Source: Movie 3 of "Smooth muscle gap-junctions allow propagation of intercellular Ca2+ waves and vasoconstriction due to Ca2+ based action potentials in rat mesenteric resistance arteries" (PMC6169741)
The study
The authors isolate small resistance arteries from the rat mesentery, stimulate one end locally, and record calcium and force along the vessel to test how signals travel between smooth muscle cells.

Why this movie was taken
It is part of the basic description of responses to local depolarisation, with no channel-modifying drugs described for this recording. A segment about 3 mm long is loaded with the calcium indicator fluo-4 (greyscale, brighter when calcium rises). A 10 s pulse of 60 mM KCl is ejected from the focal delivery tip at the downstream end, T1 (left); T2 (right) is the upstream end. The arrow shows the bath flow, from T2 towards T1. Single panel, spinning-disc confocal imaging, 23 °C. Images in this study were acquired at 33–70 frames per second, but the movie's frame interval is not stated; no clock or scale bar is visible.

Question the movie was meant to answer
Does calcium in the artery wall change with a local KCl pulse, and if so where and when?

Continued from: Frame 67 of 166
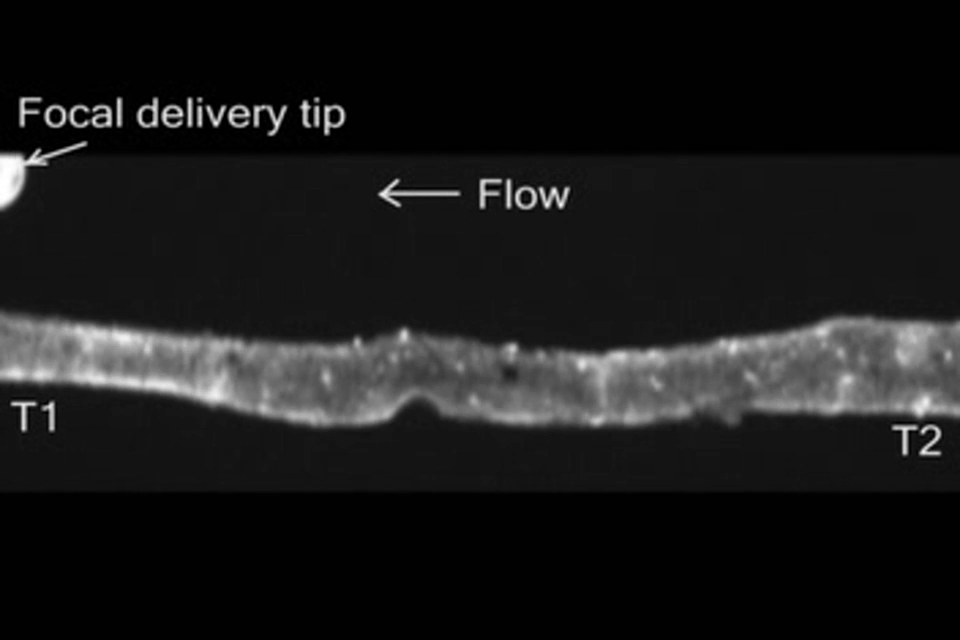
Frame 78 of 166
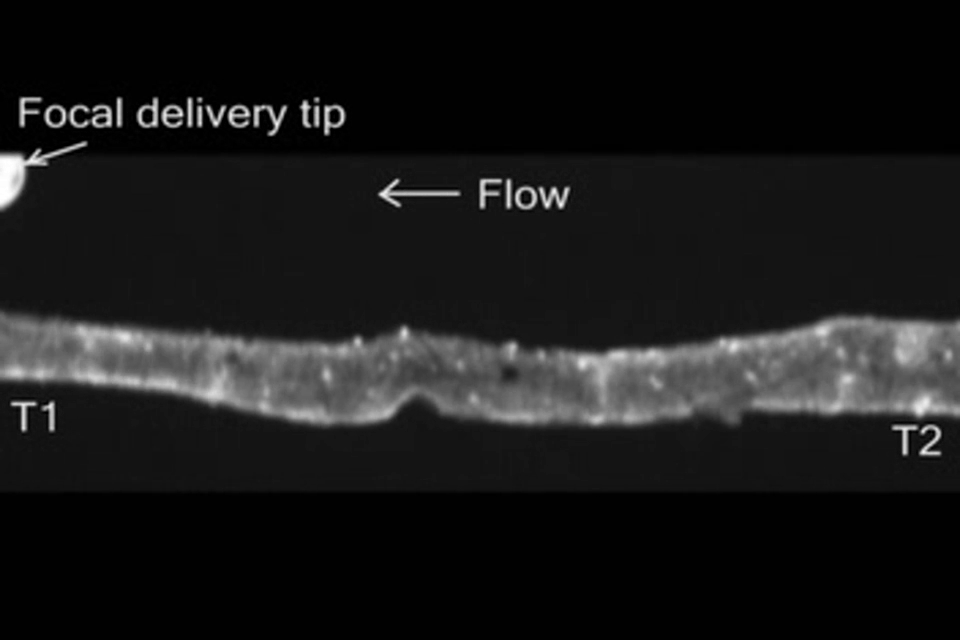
The muscle at T1 keeps lowering its calcium while holding its contraction, so calcium and force have now clearly come apart. Over roughly 5 s, by the earlier timing estimate, the fluo-4 bands fade smoothly across the active territory, and its upstream border nearly blends into the quiet wall. The wall edges are brighter but fade too. With the vessel now almost still, loss of focus becomes a weaker explanation for the dimming.

Neither wall at T1 moves outward, and the inward creep has essentially stopped. The nearby upstream spots and the indentation also hold their places, so the push has levelled off without yet reversing. This plateau supports force being near its peak: kinase activity is probably falling with calcium, but phosphatase has not yet removed enough phosphate from myosin to allow relaxation. With little pressure or stretch, the narrowed wall might also reopen slowly.

Toward T2, calcium shows no delayed rise about 11 s after the pulse.

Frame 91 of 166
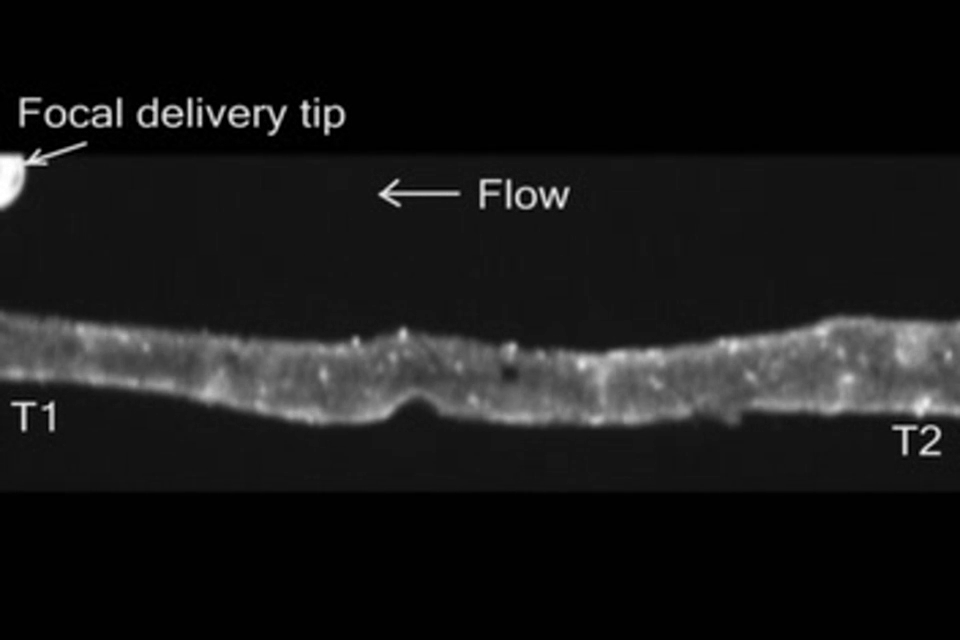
The muscle at T1 has brought its calcium down most of the way to rest, and it may be just starting to relax. Over about 6 s, by the earlier timing estimate, the fluo-4 bands fade gradually until the wall at T1 again looks dimmer than the wall toward T2. It is still 1.6–1.7 times as bright as before the pulse near the tip, but the vessel there is less than two-thirds of its resting width, which packs the dye; signal summed across the vessel is only about 10–20% above its start. The strip at the upstream margin, which hardly narrowed, is still about half above baseline, so calcium may be lingering longest there. Bright patches along both edges also dim but persist, probably reflecting dye-rich cells or wall seen edge-on.

Spots in and just upstream of the contracted segment drift very slightly back toward T1, less so farther upstream, reversing their earlier slide. The vessel barely widens and the indentation remains, so this is only a hint that force is falling. Such a lag would fit phosphatase slowly removing phosphate from myosin after kinase activity drops.

Calcium at T2 still shows no delayed rise, about 17 s after the pulse.

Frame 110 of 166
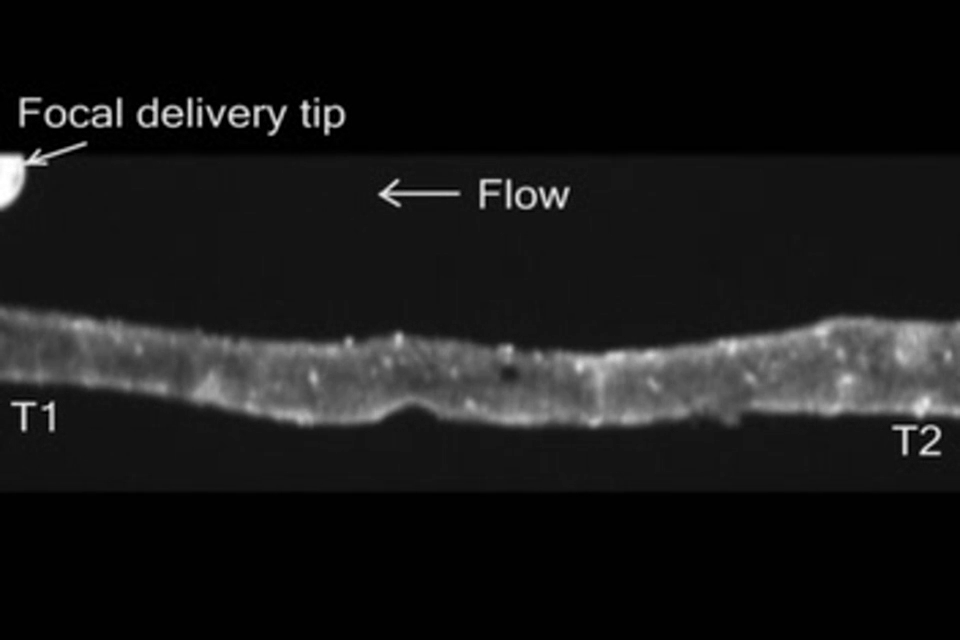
The muscle at T1 is now clearly relaxing, confirming the earlier hint: its tip-facing wall moves outward in small, steady steps and the opposite wall moves less, widening the vessel there by several percent. Wall spots in and just upstream of the contracted segment slide back toward T1, less so farther upstream, and the indentation becomes shallower. That reversal supports the view that it was passive wall buckled by the active segment's push, now unloading as force falls.

Calcium finishes most of its return. The fluo-4 bands dim from about 1.7 to 1.4 times their starting brightness, but much of that reflects the widening wall spreading its dye: signal summed across the vessel falls by only about a tenth and is then close to its start. Most of the calcium decline thus came before most of the relaxation, which spans at least 8 s by the earlier timing estimate and is still incomplete. Phosphatase is probably removing phosphate from myosin slowly at 23 °C, while elastic recoil reopens the wall.

T2 shows no delayed calcium rise about 25 s after the pulse.

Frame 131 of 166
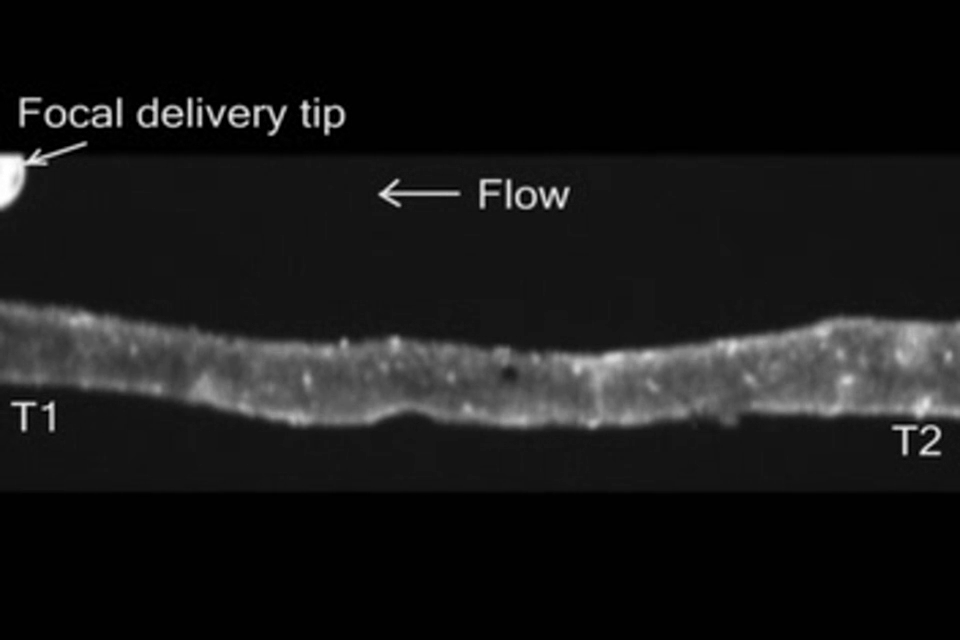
The muscle at T1 keeps relaxing slowly and steadily while its calcium stays near the resting pattern. Over about 9 s, by the earlier timing estimate, the tip-facing wall moves outward and the opposite wall barely shifts, widening the vessel there by nearly another tenth. The fluo-4 bands dim only slightly more and show no second rise, so a continuing calcium decline is not what paces this phase. Slow myosin dephosphorylation and cross-bridge detachment probably set the speed, with elastic recoil reopening the wall; the frames cannot separate these.

Wall spots in and upstream of the relaxing segment keep sliding toward T1, by less with distance, until the wall beyond mid-vessel holds still. The indentation moves the same way and becomes shallower without disappearing, as expected if some active shortening remains. The mechanical disturbance thus reached farther along the artery than the clear calcium response. T2 still shows no delayed calcium rise, about 35 s after the pulse.

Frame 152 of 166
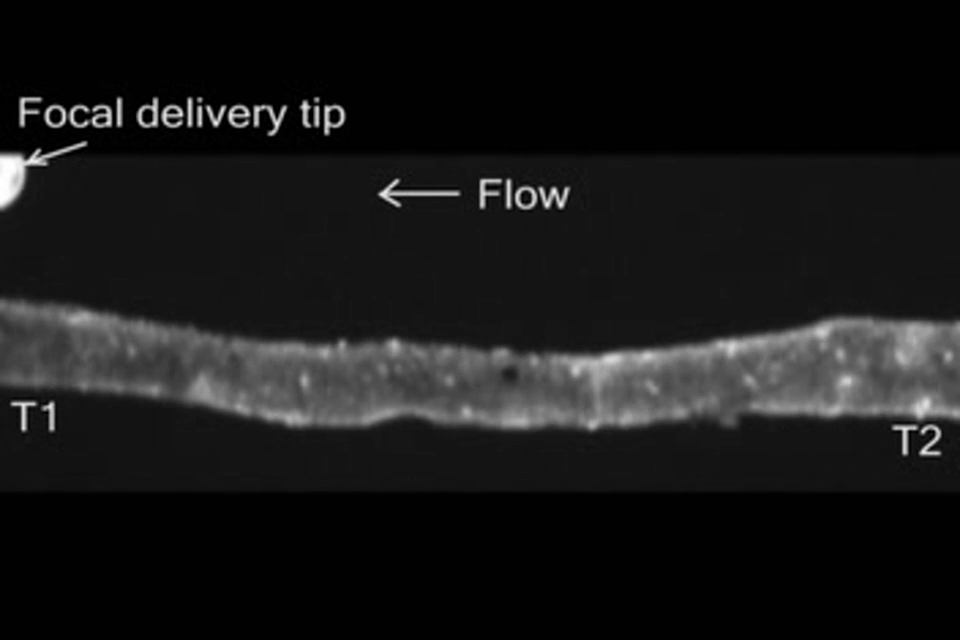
The muscle at T1 is still relaxing, but more slowly, and only a little over half of its shortening has been reversed. Over about 9 s, by the earlier timing estimate, the vessel there widens by about five percent of its resting width, compared with nearly a tenth over the previous interval of the same length, and it stands at roughly 82–84% of its starting width. Fluo-4 signal near the tip changes little and shows no second rise, so the muscle is probably shedding its remaining cross-bridge force. Slowing is expected as phosphorylated myosin runs down and stretched elastic tissue approaches its resting length.

Wall spots upstream of the contracted segment still creep toward T1 but remain displaced by about half of their earlier slide. The indentation becomes shallower and the opposite wall bows outward slightly less, so the quiet segment is unbending as the push fades. The remaining dent could reflect residual tone or slow viscoelastic recovery; the frames cannot separate these.

T2 holds still and shows no delayed calcium rise, about 43 s after the pulse.

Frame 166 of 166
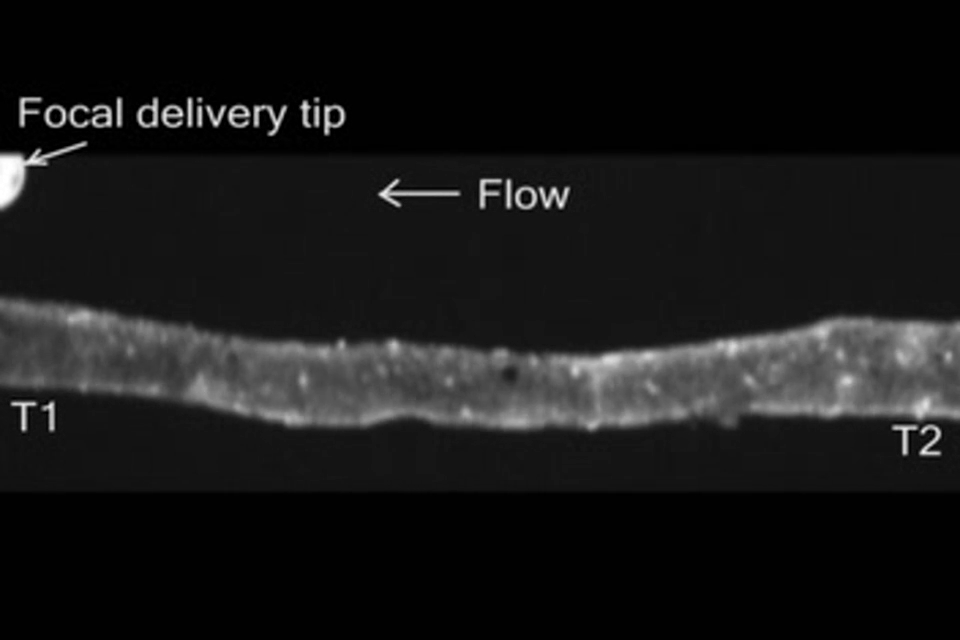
The muscle at T1 has nearly stopped widening, although its relaxation is incomplete. Over about 6 s, by the earlier timing estimate, the vessel gains only 1–2% and ends at about 85% of its starting width, so roughly three-fifths of the shortening has reversed. Wall spots and the remaining shallow indentation nearly hold still, also short of their starting places. Fluo-4 signal near the tip stays about a quarter to a third brighter than before the pulse, partly because the narrower wall still packs the dye. Residual tone, perhaps with slightly raised calcium, or slow elastic recovery could explain the remaining narrowing.

Calcium at T2 has not risen by the end, about 49 s after the pulse. The local KCl pulse therefore raised calcium quickly at T1 and a limited distance upstream, and contraction followed and outlasted it. The absence of a visible rise at T2 argues against a regenerative calcium wave or a depolarisation strong enough to open many L-type channels there. Weaker electrical spread remains possible, because fluo-4 does not report voltage, and the frames cannot settle how far the KCl itself reached beyond the tip.

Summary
Circumferential smooth muscle in this artery converts potassium depolarisation into calcium entry, probably through L-type channels, and then into contraction. If the KCl label (frames 30–52) spans the full 10 s pulse, frames are about 0.43 s apart. At rest (frames 1–29, about 13 s), calcium was stable. It rose abruptly at T1 over frames 30–32, to more than three times baseline. The responding edge then advanced upstream, quickly at first and at about a tenth of a vessel diameter per frame until frame 36 (2–3 s into the pulse), before slowing sharply; a weaker rise went on building just beyond it almost to the pulse's end. Narrowing was clear by frame 36 (about 8%), while calcium near the tip began easing around frame 40 (4–5 s). The pulse ended by frame 53, but the vessel narrowed further, to about 60–65% of its starting width at frames 72–78. Calcium was close to rest by frames 91–110 (about 17–25 s after the pulse), allowing for dye packed by the narrowed wall, with most of the contraction still held. Relaxation was clear by frame 110 and had nearly stopped by frame 166 (about 49 s after the pulse), with the vessel at about 85% of its starting width.

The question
Yes: calcium changes in the wall, but locally and transiently. Frames 30–34 show the fast rise at T1; frames 31–36 show graded upstream extension, and by frame 53 the active wall covers about the nearest fifth of the visible vessel, part of that reflecting tissue sliding. Frames 59–91 show decline. T2 shows no rise through frame 166; its regional signal only drifts down slightly. In a companion recording made with TEA and BayK 8644, calcium waves travelling well away from the tip are plainly visible, so a comparable wave here should have been seen. The movie answers whether, where and when clearly for large calcium changes, with absolute times depending on the label estimate. It answers how the signal travels only partly: neither voltage nor the KCl plume is visible, so electrical spread and direct exposure remain unseparated, and weak or brief events could be missed.

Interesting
1. The calcium territory grew as a slowing front and ended in a later, weaker margin. This could mean coupled cells reaching L-type threshold with distance, or an expanding KCl plume. In a companion recording, beads ejected with the KCl travelled about three vessel diameters upstream of the tip before flow carried them back, so direct exposure is a serious alternative, although flow may differ between recordings. In a model of coupled smooth muscle cells, removing voltage-gated calcium channels abolished the calcium wave but left passive voltage spread (PMC4978975), so voltage may reach farther than calcium here. I am confident of the graded advance, not its cause. Voltage imaging, a tracer dye in the KCl, and gap-junction block would help separate these.

2. Narrowing persisted when calcium was near rest (frame 91), and about two-fifths of it remained at the end. Slow myosin dephosphorylation, calcium sensitisation, slightly raised residual calcium or slow elastic recovery could explain it. I am confident of the lag, unsure of the mechanism. Simultaneous force and ratiometric calcium recording, myosin phosphorylation assays, warming, and Rho-kinase inhibition would test it.

3. Contraction pushed quiet wall toward T2 and indented it, and relaxation partly reversed this. The active segment may lengthen as it narrows; passive buckling is likely, but a small local calcium response is not excluded. Tracking wall markers, with tissue-registered calcium analysis, under normal axial stretch and pressure would test whether this is a consequence of a slack vessel.

